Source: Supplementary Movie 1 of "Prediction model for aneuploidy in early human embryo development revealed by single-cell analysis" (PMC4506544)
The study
The authors thaw human zygotes frozen at the two-pronuclear stage in earlier IVF cycles, culture them under time-lapse imaging until about the eight-cell stage at most, then separate the cells to measure chromosome content (array CGH) and gene expression (single-cell RT–qPCR). They compare these with the timing and form of the divisions.

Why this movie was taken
It is part of the description of how the thawed embryos develop and divide. Two embryos are shown side by side, labelled V3D2 (left) and V6C3 (right), in a dish with individual microwells. There is no fluorescent marker; the movies were compiled from brightfield images (10× objective), taken every 5 min in culture. Time stamps were added, but those visible are partly cut off and differ between panels, so the clocks may not be aligned. Multi-capture images from the last frame (other focal planes) are added at the end and are not further time points. No scale bar is given, and the chromosome status of these two embryos is not stated.

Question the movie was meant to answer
How does each embryo divide during the recording, and are the two alike or different?

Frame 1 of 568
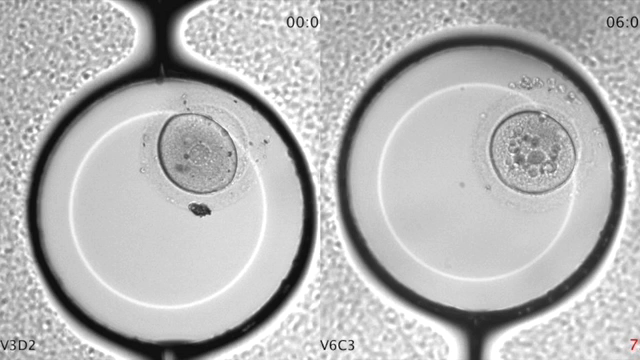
Each microwell holds one thawed human zygote, a single large cell inside its zona pellucida, the faint glycoprotein coat visible as a halo around the sharply outlined cell. A fertilised egg normally carries a maternal and a paternal pronucleus that replicate their DNA, meet near the centre and break down as the first mitosis begins. Spindles then segregate the chromosomes, and actomyosin rings cleave the cytoplasm into smaller blastomeres without overall growth. In human embryos, stored maternal RNA and protein run these first cycles, and major genome activation comes around the four- to eight-cell stage. The recording tests how regularly each embryo cleaves, and whether the two agree.

Both are still uncleaved. V3D2 is slightly oval with fairly even cytoplasm, and a rounded central area containing small bright granules is probably pronuclear, with nucleolar precursor bodies inside; this focal plane does not resolve two separate pronuclei. V6C3 is rounder, and its centre is crowded with round inclusions, perhaps vacuoles or lipid-rich bodies, which obscure any pronuclei. Whether they predate freezing or reflect cryodamage cannot be told here. Both cells have intact outlines and neither looks collapsed, consistent with survival of the thaw, though competence to divide remains to be shown.

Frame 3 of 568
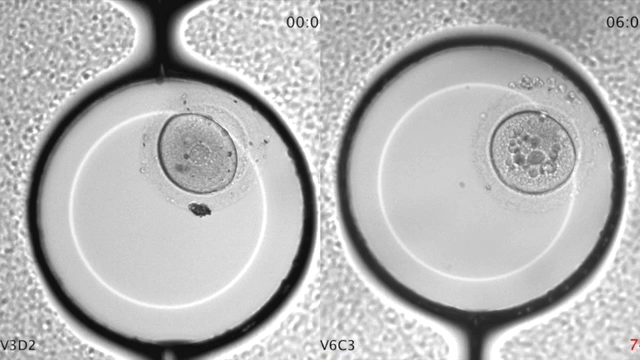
Neither zygote can be said to have moved on in its cell cycle yet, because this interval spans only about 3 minutes. V3D2 is the same captured picture throughout, so its unchanged oval outline and granule-bearing central disc cannot count as evidence of stability. They do show that the probable pronuclear region is intact at the start, and that no furrow or ruffling marks the cortex.

V6C3 receives one new capture, 5 minutes after the first. Its large round inclusions keep essentially the same arrangement, with no clear fusion, swelling or dispersal, so they are stable bodies at least over minutes. Their crowding still hides any pronuclei, and its nuclear stage remains unknown. Such a pause would be unremarkable: the human first cell cycle lasts about a day, and pronuclear-stage DNA replication and mitotic preparation can continue without changing the cell's outline.

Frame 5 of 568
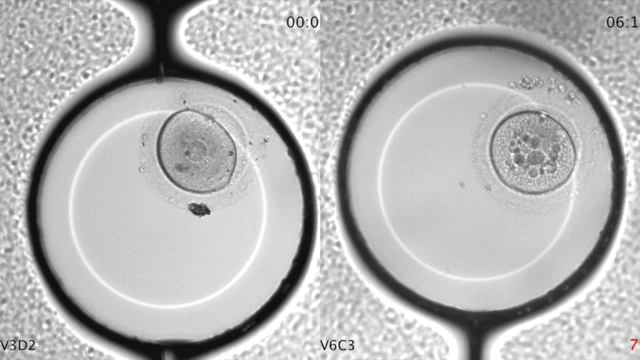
V3D2 is still in the pronuclear stage, with its nuclear envelope probably intact. The central area now shows as a rounder, more sharply bounded disc, which strengthens the pronuclear reading and argues against envelope breakdown having begun. The sharper edge may come from a slight change of focus or a small turn of the pronucleus, so it need not mean growth. A compact dark body sits at the disc's rim, and a second pronucleus is not resolved.

V3D2's cortex changes in the one new capture here, 5 minutes after the first: its rounded upper end has drawn into a blunt corner, and the outline is about 2% wider on average. Post-thaw volume adjustment would fit both; local cortical tension, or a tether to the zona or polar-body region, could also pull the corner. It does not cross the cell, so it is not a cleavage furrow.

V6C3 keeps its round outline and clustered inclusions, with no visible progress toward division.

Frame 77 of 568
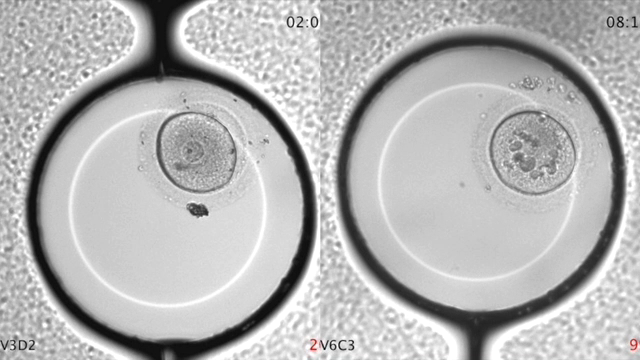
V3D2 shows that it holds two pronuclei lying side by side, as expected of a normally fertilised zygote before its first mitosis. From about 75 minutes on its clock a second rounded outline comes into view against the central disc, clearest over the next 15 minutes, with small bright bodies along their contact, probably nucleolar precursor bodies. The second outline then fades by about two hours while the first stays sharp. It has probably drifted out of focus, because envelope breakdown usually takes both pronuclei together. The first disc also slides until it overlaps a compact dark body that had lain at its rim and hardly moves within the cell; the body is therefore probably a cytoplasmic inclusion.

V3D2's cortex relaxes: the blunt upper corner rounds off mostly in the first 40 minutes or so, which favours recovery of volume and tension after thawing, though release of a local attachment remains possible.

V6C3 keeps its shape, but its inclusions shift from a compact cluster into a looser arrangement, probably carried by cytoskeleton-driven flow. Its pronuclei remain hidden. Neither cell has a furrow after these two hours.

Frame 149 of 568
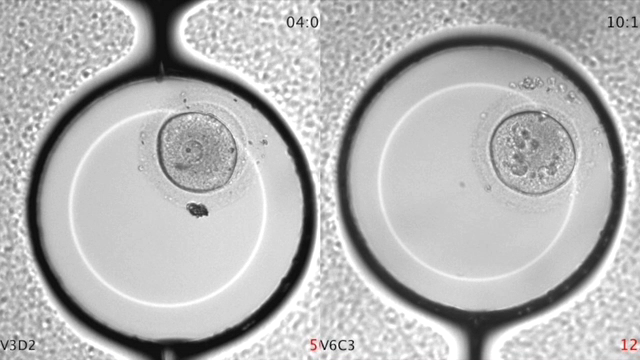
Both zygotes are still in their first cell cycle after about two more hours, with smooth cortices and no furrow. V3D2 keeps one sharply rimmed pronuclear disc with small bright bodies inside, so at least that pronucleus still has an intact envelope; its partner stays out of view. The disc drifts slightly to and fro while the dark body over it hardly moves, which fits an inclusion lying above or below the pronucleus better than a nucleolar precursor body inside it. The cytoplasm remains granular and the outline stable.

V6C3 is reorganising internally. Its large inclusions separate gradually and now lie mostly in an arc along one side and the base of the cell, leaving a finely granular, largely inclusion-free region from the centre toward the opposite upper side. Individual bodies stay recognisable through much of this slow drift, which favours transport over dissolution. Microtubule- and actin-driven flow may be moving them, and pronuclei, asters or a forming spindle could be excluding them from the cleared region. No pronuclear outline or spindle is resolved there, so whether V6C3 has entered mitosis remains open.

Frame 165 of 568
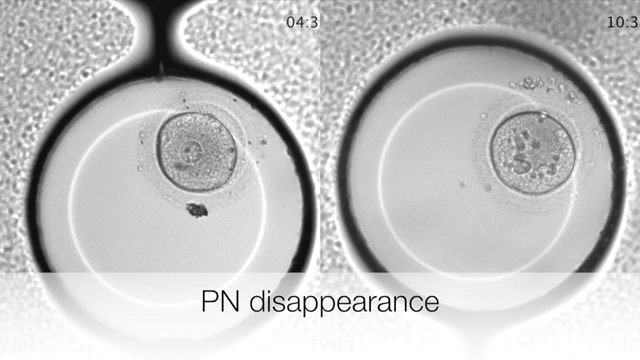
The authors' caption, "PN disappearance", puts the zygotes at or near entry into first mitosis. At this step CDK1–cyclin B activity normally disassembles the lamina and nuclear pores, so the pronuclear envelopes break down and spindle microtubules can reach the chromosomes. V3D2 has not clearly done this yet: its visible pronucleus keeps a sharp rim and bright internal bodies through the roughly 25–30 minutes by its clock, so the caption probably announces an imminent event there. V6C3 shows no pronuclear outline in its finely granular, cleared region, which fits breakdown or pronuclei hidden by inclusions or focus; the moment of loss is not visible.

V6C3's inclusions keep their arc, but one near the lower edge of the cluster becomes larger and rounder over the later part of the interval. Neighbouring vacuoles may be fusing, though a body turning or rising into focus could look the same. Both cortices stay smooth, with no furrow.

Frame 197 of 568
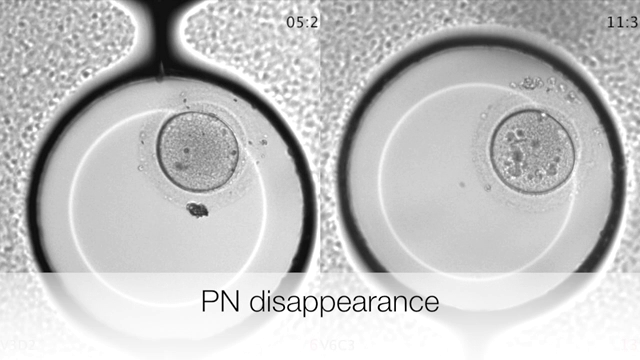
V3D2 now enters its first mitosis: its pronuclear envelope breaks down. The disc in view is still distinct early in this roughly 50-minute interval, then its rim fades over some 25–30 minutes and cannot be found after about 5 hours 15 minutes on the clock. The loss is progressive and lasts to the end of the interval. Nuclear and cytoplasmic contents can now mix, and a spindle is probably assembling, though none is resolved. The cytoplasm becomes more evenly granular and the cell slightly rounder, consistent with raised mitotic cortical tension.

The dark body outlasts the disc in the same place. Nucleolar precursor bodies normally dissolve by envelope breakdown, so this supports its being a cytoplasmic inclusion over the pronucleus.

V6C3's inclusions keep rearranging, and the enlarged one does not persist as a single large body, which weakens the fusion idea. Its pronuclear loss remains unseen, and neither cell has a furrow.

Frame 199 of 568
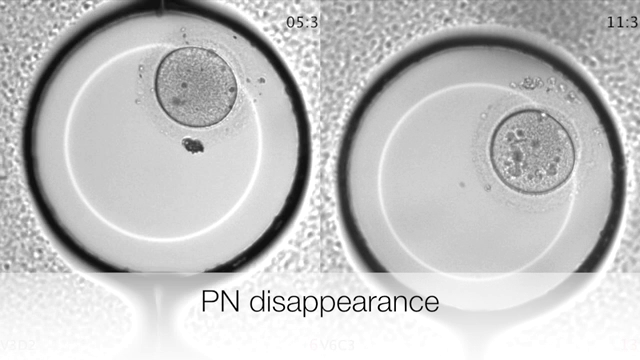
V3D2 remains in early mitosis with its pronuclear envelope gone. It has one new capture here, 5 minutes after the last, in which its whole microwell jumps within the field together with the embryo, so this is a shift of the dish or image registration rather than cell movement. The cell keeps its rounded outline, and its small dark inclusions hold the same arrangement within evenly granular cytoplasm. No disc reappears after the shift, which supports true envelope breakdown over a pronucleus briefly leaving focus.

The quiet exterior probably hides spindle assembly and chromosome capture, with the spindle checkpoint delaying anaphase until kinetochores attach. In other human zygotes, the furrow follows pronuclear breakdown by about two and a half hours on average (PMC11199590), so its absence here is expected.

V6C3 is shown in the same capture throughout, so nothing can be said of its progress; its nuclear stage is still unresolved.

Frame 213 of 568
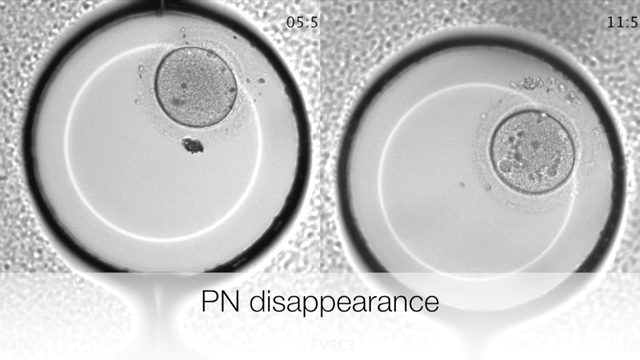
V3D2 stays in mitosis without visible progress over these roughly 20 minutes. Its cortex is smooth and round, its inclusions hold their places and no nuclear disc re-forms, so the cell is probably still building its spindle or aligning chromosomes before anaphase.

V6C3's interior is more active. Its inclusions spread from a tight group into a looser chain along one side and the base, with a large round body prominent near the lower cortex from early in the interval. Finely granular cytoplasm now fills more of the centre, around a small dark body that hardly moves. Outward microtubule transport, or exclusion by a growing spindle or aster, could produce this sorting, as could cortical actin flow. Neighbouring bodies change apparent size and sharpness within minutes, so rolling through the focal plane explains the large one at least as well as fusion. No pronuclear rim or spindle is resolved in the cleared centre, so mitotic entry in V6C3 is plausible but unproven. Neither cell has begun a furrow.

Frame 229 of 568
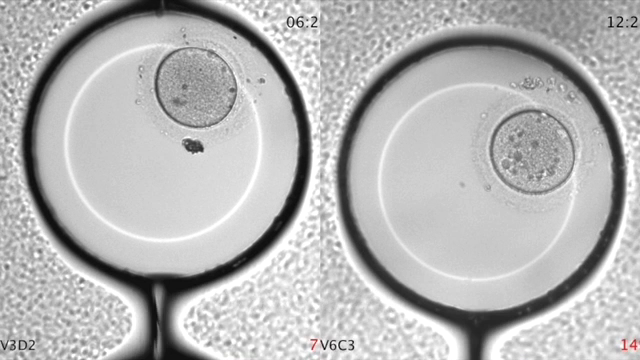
V3D2 remains in its first mitosis, now a little over an hour after its pronuclear envelope vanished. Its outline stays round over these roughly 30 minutes, its few dark inclusions barely move and no nucleus re-forms, so nothing suggests that it has exited mitosis. The cell is probably still aligning chromosomes on a spindle too faint to resolve here; without chromosome labelling, the onset of anaphase could not be seen directly.

V6C3 continues its slow internal sorting without dividing. The larger inclusions along one side keep nearly the same places, while those near the base shift by small steps and gather into a closer row near the lower cortex. The finely granular centre and its small dark body persist. This selective drift fits gentle cytoplasmic flow, or exclusion of inclusions from a central spindle or aster, but changing focus could contribute. It does not establish V6C3's mitotic stage. Neither cortex shows elongation or a furrow.

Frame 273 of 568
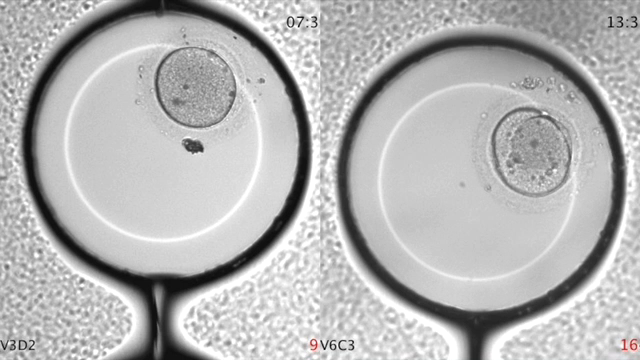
V6C3 is now changing shape as its first cytokinesis probably begins, ahead of V3D2. For roughly an hour its cortex stays round while inclusions remain around a finely granular centre. Then, within about the last 10 minutes, the cell narrows and lengthens, its upper margin indents, and a curved contour appears just inside one side. After anaphase, spindle signals normally activate RhoA at the cortex, and the resulting actomyosin ring draws the membrane inward. A furrow seen obliquely would give this notch and doubled outline. Transient cortical ruffling could look similar, and two separate blastomeres are not yet visible. If this is cleavage, V6C3 must already have entered mitosis, so its earlier clearing could reflect spindle or aster exclusion of inclusions.

V3D2 keeps its nearly round outline and inclusion pattern, with no re-formed nucleus or furrow. At roughly 2.5 hours after envelope breakdown, it is still within the usual wait, probably in late mitosis.

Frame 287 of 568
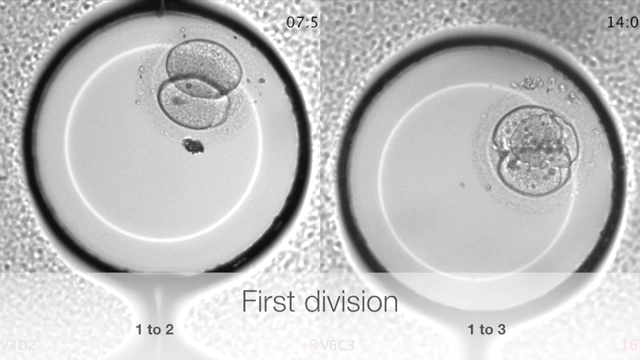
V3D2 completes its first cytokinesis, while V6C3 is still dividing. V3D2 lengthens, indents from both sides of its middle and separates into two similar-sized blastomeres within about 15 minutes of its first shape change, roughly two and a half hours after envelope breakdown. This fits a single actomyosin ring constricting between the poles of a bipolar spindle. The daughters then settle and overlap in view.

V6C3's earlier notch was indeed the start of cleavage. Its cortex buckles at several places and ruffles deeply, and half an hour after it began to change shape its contours are still moving at their fastest. The lower blastomere is becoming distinct, but the upper region is folded and not yet divided in this plane, so the authors' caption, "1 to 3", runs ahead of what is resolved. A tripolar spindle could specify multiple furrows; abnormal cortical contractility is an alternative. In live-imaged human zygotes only one of five multipolar segregations gave direct cleavage (PMC11199590), so the two need not go together. No spindle or chromosomes are resolved.

V6C3's clock reads about six hours later, so the near-synchrony may be editorial.

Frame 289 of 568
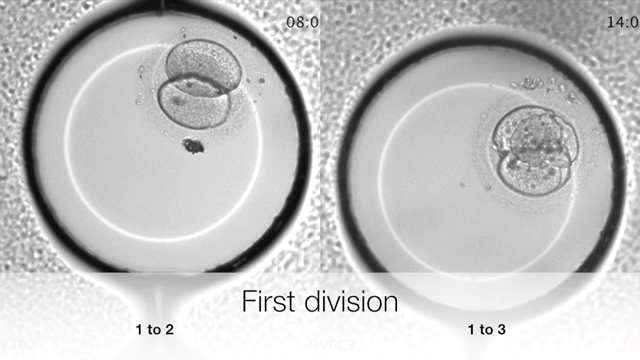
V3D2 has finished its main constriction and is settling. In the one new capture here, 5 minutes after the last, its lower blastomere loses the small doubled contour along one side and has a single smooth edge. A leftover cortical fold or bleb has probably been drawn back as RhoA activity and actomyosin contraction fall after cytokinesis, though a slight tilt or refocus of the cell could also hide it. The two blastomeres keep their similar sizes and overlap. No nucleus is resolved in either, so nuclear re-formation cannot be judged yet.

V6C3 is shown in the same capture throughout, in the middle of its cleavage, with a deep notch on one side, folded contours opposite and a band of inclusions between upper and lower parts. Its stillness is therefore not evidence that the furrows hold. Whether it will form three fully separate blastomeres, as captioned, cannot be judged from this view.

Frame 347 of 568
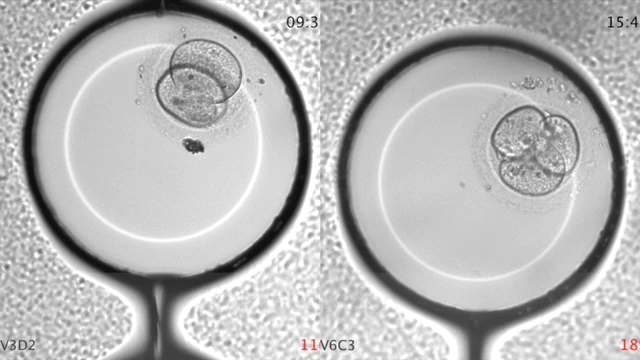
V6C3 resolves into three blastomeres, which largely supports the "1 to 3" caption. Its cortex keeps ruffling for about the first 25–30 minutes while the upper region is split by a cleft; a small rounded contour at the cleft shrinks away as it closes. By about 45 minutes separate upper, side and lower cells have rounded up, and they remain apart to the end. This favours lasting partitions over ruffles or fragments, although complete cytoplasmic separation is unproven. Inclusions lie in all three, and the edge of the lower cell becomes visible as an arc across the side cell, so the two overlap in depth. A tripolar spindle probably guided this division; in other human embryos, tripolar mitosis leaves cells with grossly unbalanced chromosome sets (PMC5575028).

V3D2 stays at two similar-sized cells, which slide and overlap further. From about 25 minutes on, an irregular granular patch with a dark scalloped edge appears within the lower cell near the contact and spreads toward its far margin; it could be a tilted contact face, a membrane fold or gathered organelles. The lower cell turns angular late and partly smooths; no second furrow persists. No interphase nuclei can be confidently identified in either embryo.

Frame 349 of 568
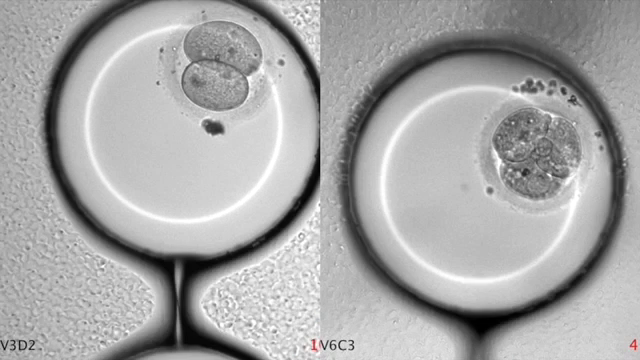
The timed record ends here, with V3D2 at two cells and V6C3 at three, and the added multi-plane images begin. For V3D2 this is also a jump in time. The same pictures close another recording of this embryo by the same authors, after timed frames running to about 19.5 hours on its clock, so they were taken some ten hours after the last timed view here. Over that gap the two blastomeres stayed undivided and slid from a broad overlap to a narrow one, meeting now along a clear boundary. This supports complete first cleavage and a long second cell cycle, during which the cells readjust against each other inside the zona.

V6C3's three main cells keep their arrangement and show clefts at their junctions, strengthening the "1 to 3" reading. Small rounded profiles appear where they meet. These could be cytoplasmic fragments pinched off during the irregular cleavage, a polar body, overlapping cell margins or vacuoles. Another rounded outline in the lower cell may be a vacuole or nucleus. One plane cannot decide, so nuclear content remains unresolved.

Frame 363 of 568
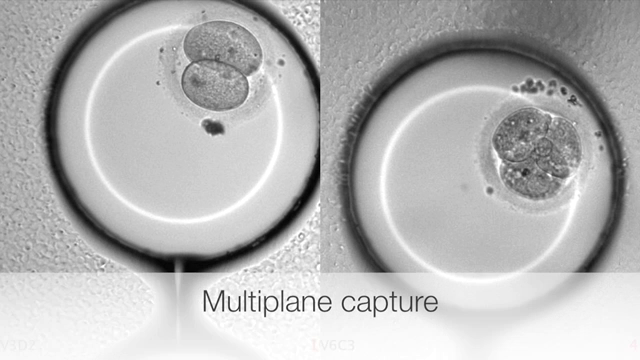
Neither embryo changes here, and no culture time can be read from this interval: the caption "Multiplane capture" fades in over an image in which every blastomere boundary and inclusion stays in place. It confirms my reading that the timed record has ended. The stillness is that of a held picture, so it says nothing about whether the cells are arrested or preparing their next division.

The held plane still supports the contrast between the two embryos. V3D2's cytoplasm is partitioned into two similar-sized, smooth blastomeres, as expected from one bipolar cleavage. V6C3 has three main cells, with small rounded profiles at their junction and a rounded outline in the lower cell. Whether these are fragments, a polar body, vacuoles or a nucleus is still open. Other focal planes could help by showing whether each profile has its own membrane and whether any nucleus contains nucleolar precursor bodies, but they cannot reveal chromosome content.

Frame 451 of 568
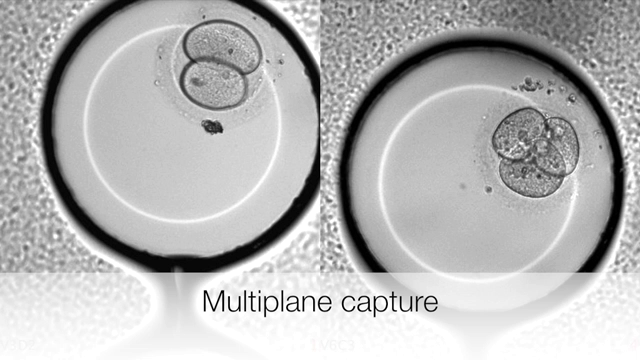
The focus steps through both embryos while well, zona and debris change sharpness together, so no division, movement or swelling should be read from this interval. V3D2 is seen about ten hours after its last timed view.

V6C3's three main blastomeres gain depth here. The upper, side and lower cells each show a smooth, dark, convex border in the newer planes, which favours three membrane-bound cells over one ruffled cell and strengthens "1 to 3". The side and lower cells overlap as a pale lens that ends at the junction, where a rounded profile had stood. That profile is therefore probably part of the overlapping margins, though a small fragment remains possible. The rounded outline in the lower cell fades as the focus moves on, so it is a deeper or shallower body, perhaps a nucleus or vacuole. Granules and inclusions occupy all three cells.

V3D2 shows two complete, smooth outlines meeting with only a narrow overlap in every plane, so its cells really have shifted since the timed record. No extra cell is revealed, consistent with a single bipolar cleavage. No nucleus is convincingly resolved in either embryo, so nuclear number and chromosome balance remain unknown.

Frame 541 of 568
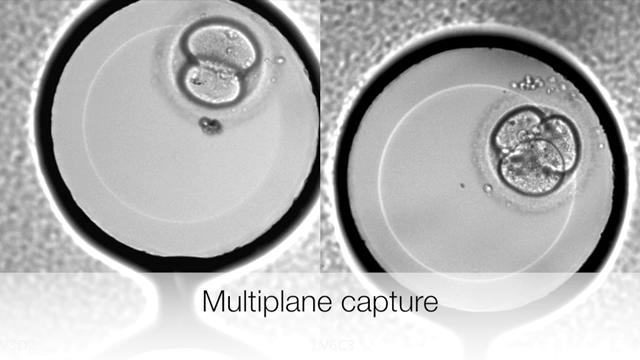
Neither embryo develops over this interval: the focus steps further through the same held cells, and these planes refine their three-dimensional arrangement.

In V6C3, one plane closely reproduces the last timed view, so its images were taken near the end of its timed record and do show how that division left the embryo. The arc of the lower blastomere becomes continuous, rising over or under its neighbours and crossing the side cell, so its outline is nearly a complete circle. It is therefore larger than its exposed part suggested, and the three cells are partly stacked, each with its own curved surface. This further supports "1 to 3". It accounts for rounded contours at the junction as overlapping margins, but not for the rounded outline seen within the lower cell in the first plane, which could still be a nucleus or vacuole. The cells look broadly similar in size, but equal cytoplasm would not imply equal chromosome shares.

V3D2 still has only two blastomeres. Its boundary becomes a doubled, uneven line, probably a tilted contact, and the lower cell's dark inclusion resolves into clustered granules rather than a nucleus. Nuclei remain unconfirmed in both embryos' daughter cells, so the contrast rests on cleavage form: one-to-two against probable one-to-three.

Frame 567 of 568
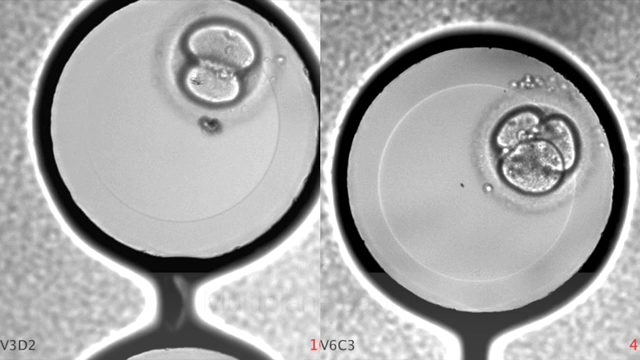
Neither embryo develops further in these last planes. The focus makes one small step and then holds while the caption fades, so the movie ends with V3D2 at two cells and V6C3 at a probable three.

V6C3's lower blastomere keeps its continuous curved margin across its neighbours in this plane too, so the margin is a real cell edge seen through overlapping cells. A few small bright rounded bodies also stay at the junction. Not all of the profiles there are therefore overlapping margins; some are probably small fragments or inclusions. V3D2's two smooth cells still meet at one granular contact, with no third cell revealed, about ten hours after its timed record here ends.

The embryos therefore differ in how they first cleave. V3D2, with two pronuclei seen beforehand, constricts once, quickly and symmetrically, as expected from a bipolar spindle. V6C3 ruffles for about an hour and divides irregularly into probably three, perhaps from a tripolar spindle. No spindle, chromosomes or confirmed daughter nuclei are seen, so neither embryo's chromosome balance can be judged, and the unaligned clocks prevent a fair comparison of timing.

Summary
Stored maternal RNA and protein run a human zygote's first cycle: pronuclei break down, a spindle segregates chromosomes, and actomyosin divides the cytoplasm within the zona. Times are approximate because the clocks are clipped; each embryo is captured every 5 minutes, about once per three frames.

V3D2 shows two adjacent pronuclei between about 1.2 and 1.9 hours on its clock. One stays in view until about 5 hours, when its rim fades over 25–30 minutes. The cell rounds slightly and, at about 7.6–7.8 hours, divides within roughly 15 minutes into two similar-sized blastomeres, about 2.5 hours after envelope breakdown, close to the average for other human zygotes (PMC11199590).

V6C3's clock starts about six hours later. Its large inclusions disperse toward one side and the base, around a finely granular region, but its pronuclei are never resolved. From about 13.5 hours its cortex ruffles and furrows irregularly for about an hour before three main cells round up. A tripolar spindle is a probable cause, though no spindle is visible.

Timed recording ends near 9.5 hours for V3D2 and 15.5 hours for V6C3. The later planes show V6C3 close to that point, but V3D2 some ten hours later, still at two cells with less overlap.

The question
The embryos cleave differently. V3D2 makes one smooth, roughly equal division into two; V6C3 makes a ruffled, multi-furrow division into probably three. The movie answers clearly for V3D2 and for the contrast in form, but only partly for V6C3, because cytoplasmic separation and nuclei are not confirmed.

Frames 46–56 show V3D2's two pronuclei and 165–197 its envelope breakdown. Frames 273–287 show V3D2's cleavage and the start of V6C3's, which is still under way at 287 and resolves into three by about 317. Frames 349–567 show two cells against three overlapping outlines. Relative timing remains unanswered because the clocks may not be aligned. V3D2's later division is not in this movie, though another recording of it reaches four cells by about 22 hours. V6C3's later divisions and both embryos' chromosome content remain unknown; three cells suggest missegregation without demonstrating it.

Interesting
First, V6C3's inclusions redistribute for hours before cleavage (frames 5–229). Spindle or aster exclusion, or cytoplasmic flow, could sort them. The movement is clear, the cause a guess. Tracking them with live microtubule and actin markers, then perturbing each network in donated embryos, would test this.

Second, V6C3's cortex ruffles widely for about an hour before its partitions settle (frames 269–317), while V3D2's furrow closes in about 15 minutes. Competing furrow signals from a tripolar spindle could do this, as could abnormal cortical contractility. I am confident of the ruffling, and only moderately of the tripolar explanation, since in live-imaged human zygotes only one of five multipolar segregations gave direct cleavage (PMC11199590). Imaging tubulin, centrosomes, chromosomes and active RhoA together would separate them.

Third, V3D2's blunt cortical corner appears within the first 5 minutes, with a slightly wider outline, and relaxes by frame 77, perhaps reflecting volume and tension recovery after thawing. The change is visible, but the link to thawing is weak because a local attachment could have released. Comparing fresh and thawed zygotes by three-dimensional volume and micropipette tension measurements would test it.

